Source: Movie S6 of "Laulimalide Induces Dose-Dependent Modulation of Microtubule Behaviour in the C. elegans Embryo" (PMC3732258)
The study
The authors make the eggshell of one-cell C. elegans embryos permeable by RNAi (perm-1 or ptr-2; which one is not stated for this movie), add microtubule-binding drugs around the first mitotic division, and compare the acute effects of laulimalide with those of paclitaxel and nocodazole at various doses.

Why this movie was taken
It shows one embryo given paclitaxel at 1 µM, a relatively high dose, as the comparison for laulimalide at the same dose. GFP-beta-tubulin (green) reports microtubules and centrosomes; mCherry-histone (red) reports chromatin. Single panel, spinning disc confocal; Z-stacks of 5 planes, 2 µm apart, shown as maximum projections. The clock reads min:s, with drug addition at time zero, and runs from -00:29 to 13:44 over 45 frames. The methods give one stack every 15 s, but the clock averages about 19 s per frame. No scale bar is visible. In the paper's figures posterior is to the right; this is not stated for the movie.

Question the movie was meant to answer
What happens, if anything, to the microtubules, centrosomes, chromosomes and first division after 1 µM paclitaxel is added, and how soon?

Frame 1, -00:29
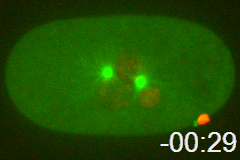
This is a one-cell *C. elegans* embryo shortly before its first mitosis, 29 s before paclitaxel is added, so it serves as its own baseline. Normally the sperm-derived centrosomes nucleate microtubule asters that bring the maternal and paternal pronuclei together, centre them and align along the long axis. After nuclear envelope breakdown the asters build a spindle, which cortical dynein pulls toward the posterior, giving an unequal division. All of this depends on microtubules growing and shrinking rapidly. Paclitaxel binds polymerised β-tubulin and suppresses that turnover, so the experiment asks which steps fail, and how soon.

Here GFP-tubulin is concentrated at two compact centrosomes near the cell centre, each with a faint aster, as expected of maturing centrosomes in prophase. Histone is still diffuse and speckled in rounded nuclei that tubulin has not invaded, so the envelopes are probably intact and the chromosomes still condensing. No spindle has formed.

There appear to be three nuclei, one smaller and brighter, rather than two. Only one polar body is visible, at the cell edge nearest the small nucleus. The small nucleus is therefore probably a second polar body that was retained or taken back: resorption of the second polar body is the main known side effect of too strong *perm-1* RNAi (PMC3173474), though the RNAi used here is not stated. Polar bodies usually mark the anterior, so I would not assume posterior is to the right.

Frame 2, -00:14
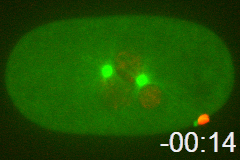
The embryo is still in prophase just before paclitaxel arrives, and 15 s has brought no clear change of stage. Both centrosomes keep compact, tubulin-rich cores with faint asters, and they lie only marginally farther apart. That is too small a shift to call a separation step, so this pair of frames mainly shows how little they move between time points without the drug.

Histone still fills rounded nuclei that exclude bright tubulin, so the envelopes are probably still holding. In the upper nucleus the signal lies partly at the periphery, which would fit chromatin lying against the envelope, while the smaller nucleus now has a smooth, full outline. Its speckle pattern differs from the previous frame, but chromatin drifting between the widely spaced focal planes could explain that, so it is not evidence that condensation has advanced or reversed. The three-nucleus reading holds, and the polar body is unchanged.

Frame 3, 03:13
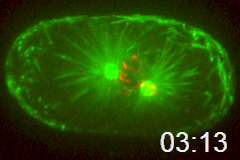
Between these frames paclitaxel has entered and driven tubulin into polymer throughout the cell. GFP-tubulin's diffuse cytoplasmic haze has dropped relative to the polymer (display contrast also differs) as both asters grew long, thick fibres and bundles appeared along most of the cortex. Many cortical bundles run parallel to the surface with no visible link to a centrosome. Paclitaxel lowers the tubulin concentration needed for assembly, so they probably nucleated locally, though released astral microtubules could contribute. The onset falls somewhere within this 3.5-minute gap.

The cell cycle has kept moving: histone has resolved from diffuse speckle into condensed chromosomes, and the centrosomes' tubulin cores are about 45% wider. The paper's solvent-only embryo enlarges its cores just as much entering mitosis, so this is probably ordinary maturation. The centrosomes have moved about 15% farther apart, so some separation continued before or despite the drug, yet no bipolar spindle or metaphase plate joins them. Chromosomes still outline a tubulin-poor space between them, so whether the envelope has broken down is unclear. Histone overlapping the centrosome nearer the smaller nucleus is probably that nucleus's chromosomes, attached or merely superimposed in projection. The polar body is no longer seen; it may have left the imaged planes, rolled out of view or been displaced during drug addition.

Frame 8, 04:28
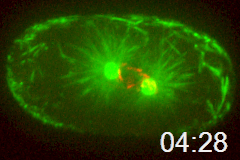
The condensed chromosomes are being drawn or squeezed into the gap between the centrosomes, but the centrosomes themselves do not move apart. At first the histone forms a loop bulging to one side of the line between the centrosomes. The bulge contracts steadily over the first 60 s, reaching less than half its height by 04:13, and then stops. By 04:28 the histone traces a smaller outline centred on that line and running from one centrosome to the other, without a metaphase plate. Microtubule attachment after nuclear envelope breakdown could do this, but so could movement or rotation of a still-intact nucleus between the two asters. The tubulin-poor centre persists, so breakdown remains unproven.

The cortical polymer is reorganising as well. At the cell end nearer the smaller nucleus, bundles that lay nearly parallel to the surface become fewer, thicker and angled, meeting in V-shaped junctions. Paclitaxel-stabilised microtubules can therefore still be moved, probably by crosslinkers, motors or cortical flow, even though their turnover is suppressed. The asters remain large, so polymer is plentiful, yet it is not forming a bipolar spindle.

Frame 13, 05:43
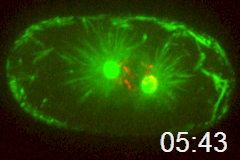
The condensed chromosomes no longer share one closed outline, yet no spindle organises them. By 04:58 the chromatin bridging the two centrosomes has opened, leaving one group beside the centrosome farther from the small nucleus's chromatin and another near the opposite centrosome. This makes rotation of an intact nucleus less likely and favours envelope breakdown, though without an envelope marker that remains inference. The split is not convincing anaphase: no metaphase plate preceded it, and the centrosomes stay almost the same distance apart. From 05:28 the first group sits slightly off its centrosome, toward the midzone, perhaps through weak capture or pushing by stabilised microtubules. Chromatin still overlaps the other centrosome, so superposition cannot be excluded.

At the nearby cell end, neighbouring cortical bundles draw together into one bright, angular junction, and a lower bundle straightens. Crosslinking and motor sliding probably drive this consolidation. Large asters persist, so the failure looks like one of organisation and force balance rather than lack of polymer.

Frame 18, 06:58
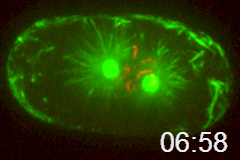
The chromosomes are now highly condensed and coming apart as separate rods, but the embryo still builds no spindle to align them. At 06:13 they still trace a rounded outline around the tubulin-poor centre, so I inferred loss of that outline too early at 04:58; some nuclear boundary may have lasted longer. From 06:28 they become short bars at varied angles. One bar lies well off the axis between the centrosomes by 06:43, which favours loss of confinement, though still without an envelope marker.

Histone over the centrosome nearer the small nucleus shrinks while a bar emerges beside it, so some of that chromatin probably moved toward the midzone. Stabilised microtubules may push chromosomes or hold them weakly, without balanced attachments to both poles. The centrosomes separate barely, if at all.

At the nearby cell end, the upper bundles pull free of the angular junction. Its branches spread, then consolidate into one thick, curved bundle, while the asters, especially the nearby one, look somewhat shorter. Polymer is therefore still being remodelled, probably by motors and crosslinkers.

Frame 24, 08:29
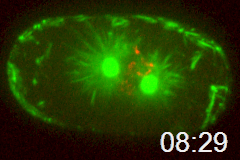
The embryo is stalled with chromosomes condensed but unsorted. Over 90 s the centrosomes stay almost exactly the same distance apart, no microtubule bundles span the gap, and chromosomes neither align nor segregate. Their rods bend, shift and partly cluster beside the centrosome near the cell end with the angular bundles, with one piece still well off-axis. This jostling without net progress suggests weak or unbalanced attachments, or passive pushing by stabilised fibres. The last histone over that centrosome fades by about 07:58. It may have joined the cluster or changed depth, and bright tubulin could mask it. The group between the centrosomes, farthest from the off-axis piece, becomes fainter and more speckled, but focus could explain that, so I would not call it decondensation.

Cortical polymer keeps coarsening: bundles become shorter, thicker bars separated by clearer gaps. At the nearby end the curved bundle straightens into a stiff, angular frame, and a loose cluster above it compacts into one rod. Crosslinking and motor sliding probably dominate. The asters persist, with little further change.

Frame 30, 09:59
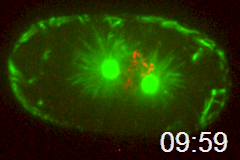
The embryo is still stalled in a mitosis-like state. Its chromosomes draw closer together but show no plate or poleward separation. The off-axis chromatin becomes linked by histone signal to the cluster beside the nearby centrosome, while the fainter group narrows into a streak between the poles. Centrosome spacing is unchanged. Weak capture or crowding by the asters could gather chromosomes this way without a working spindle, though projection may make separate pieces look joined. Distinct rods remain, so there is no clear mitotic exit, and no furrow appears. In other work, one-cell embryos take about 4 min from nuclear envelope breakdown to the first cytokinetic contraction, and a checkpoint triggered by poor attachment stretches this to about 5 min (PMC11022077). This embryo's chromosomes have been loose for at least 3.5 min, so a checkpoint delay is possible but not shown.

At the nearby end, a thin crossbar becomes clearer below the corner of the angular frame and stays in place. A short branch at the corner shortens and folds into it, leaving one compact bright spot by 09:44, while a fainter parallel bundle stays beside the long strut. Above the frame, the thick rod also contracts toward a spot. These bundles may be tilting until seen end-on, or being compacted by motors and crosslinkers. The asters change little.

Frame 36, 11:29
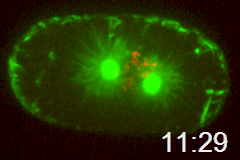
The embryo still makes no spindle, plate or furrow, and its chromosomes are now loosening rather than gathering. Through about 11:14 the histone beside the nearby centrosome keeps recognisable bent rods. By 11:29 it is fainter, patchier and less clearly joined to the off-axis piece, so the link I described at 09:59 was transient or a projection overlap. Early decondensation is possible, but that piece stays compact and depth changes could blur the rest, so mitotic exit is not shown. The centrosomes widen by only a few percent, too little to call spindle elongation.

At the nearby cell end, the compact spot at the frame's corner lengthens from about 10:59 into a second short bar, in line with the capping bar and reaching inward past the corner; by 11:29 the long strut is coming away from it. An end-on bundle may be swinging into view, or one bar sliding along the other. Either way, stable bundles still move and lose crosslinks, probably under motor or cortical forces. Cortical polymer looks shorter and more broken up, and the asters slightly shorter and hazier, suggesting slow remodelling or partial loss of polymer rather than a fully frozen array.

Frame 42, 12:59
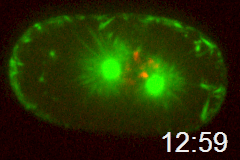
The embryo remains blocked without a spindle, plate or furrow, but its chromosomes are re-forming compact clumps. From about 11:59 the patchy histone beside the nearby centrosome gathers into one bright body close to that centrosome, while the off-axis piece shortens and stays dense. This weakens my suggestion of early decondensation at 11:29. Weak capture or crowding could cause the clumping, but focus and overlap may contribute. The histone group farthest from the off-axis piece stays faint and diffuse without a clear further loss, so its state is unclear.

The centrosomes again widen, by about 5%. Slow pushing or cortical pulling is possible, but chromatin does not separate with them, so this is not evidence of anaphase.

At the nearby cell end, the two bars at the frame's corner part by 11:59. The inner one tilts, and the long strut becomes shorter and tapered. Elsewhere on the cortex, a triangular loop collapses into one oblique bar. Crosslinked bundles probably still slide and zip together, perhaps with some polymer loss, while the asters persist.

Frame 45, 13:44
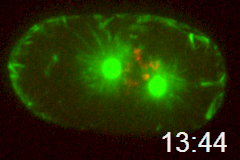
The embryo reaches the end of the recording still without a bipolar spindle, metaphase plate or furrow, although its chromosomes stay in dense pieces and keep shifting. The off-axis piece lengthens into two joined lumps reaching toward the cluster at the nearby centrosome, so its shortening at 12:59 was probably a change of orientation. The compact body there shrinks, while the faint group stays diffuse, too dim to tell poorly focused chromosomes from decondensing ones. The centrosomes widen by about another 2%, but chromatin still does not separate with them.

Cortical bundles keep pivoting and breaking links. At the nearby end two bars line up by 13:14, then part as the outer one tilts, while the long strut swings toward the cortex; above them, a compact spot draws out into a thick rod that meets the neighbouring cortical bundle. Motors, crosslinkers or cortical flow probably move this stable polymer.

Thus 1 µM paclitaxel was followed within 3.5 minutes by abundant polymer, but by no working spindle, and the chromosomes have now been loose for over 7 min, longer than the roughly 4 min from envelope breakdown to cytokinetic contraction in wild type (PMC11022077). The extra nucleus may contribute to that failure.

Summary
In a normal one-cell embryo, two centrosomes nucleate dynamic microtubules that capture chromosomes, push and pull the poles apart, and place the cleavage furrow. Before paclitaxel (-00:29), this embryo was in prophase, with small asters, diffuse tubulin and apparently three nuclei. By 03:13, tubulin had shifted into long asters and cortical bundles, many with no visible link to a centrosome, and the chromosomes had condensed. They bounded a tubulin-poor centre at 04:28, then became separate rods at varied angles by 06:58, suggesting that the nuclear boundary had gone. From then to 13:44 they shifted, clustered and loosened, but never formed a plate or segregated. The asters shortened and became hazier, while cortical bundles coarsened, moved and parted. Centrosome spacing grew by about 36% overall: roughly 15% in the unseen gap before 03:13, almost nothing until about 10:00, then a slow 11% by the end. In the paper's solvent-only embryo it more than doubled. No bipolar spindle or furrow appeared.

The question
This movie answers the question partly. In this embryo, 1 µM paclitaxel was followed by extensive polymer in the asters and along the cortex within 3 min 13 s (-00:29 versus 04:28); the gap before 03:13 hides the true onset. Chromosomes still condensed and centrosomes enlarged, but no spindle formed, and chromosomes stayed scattered (06:58, 11:29). Neither anaphase nor cytokinesis had begun by 13:44, over 7 min after the chromosomes came loose; the permeabilised solvent-only embryo entered anaphase by about 05:26 and was furrowing by 07:15. That fits stabilised microtubules failing to organise a spindle, rather than a lack of polymer, and makes solvent or permeabilisation alone an unlikely cause. This movie cannot exclude a contribution from the probable extra nucleus, show whether division was only delayed, or by itself establish dose dependence or the contrast with laulimalide.

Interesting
1. Centrosomal tubulin cores widen by about 65%, mostly before 03:13, while the asters later shorten (-00:29, 04:28, 13:44). The solvent-only embryo's cores grow to a similar size, so most of this is probably normal maturation. What differs is the end: its cores open into rings at anaphase, whereas these stay compact to 13:44, though saturation could hide a hollow. Imaging SPD-5 or γ-tubulin with and without drug would show whether the scaffold is held in a mitotic state or tubulin merely piles up on it.

2. Bundles with no visible centrosomal link line the cortex, then coarsen, move and part (04:28 to 13:44). Local nucleation, or release from the asters, may supply them, with motors, crosslinkers or cortical flow moving them. Remodelling is clear; origin is uncertain. Rapid imaging from drug addition with EBP-2 and γ-tubulin markers, then dynein or actomyosin inhibition, would test this.

3. Three nuclei and one visible polar body precede the drug (-00:29), and the paper's 1 µM laulimalide embryo also appears to have three. Retention or resorption of the second polar body is likely, since overly strong *perm-1* RNAi is known to cause it (PMC3173474), although a second polar body could lie out of view. Filming meiosis in perm-1 and ptr-2 embryos, and comparing drug responses in two-nucleus embryos, would test its cause and influence.

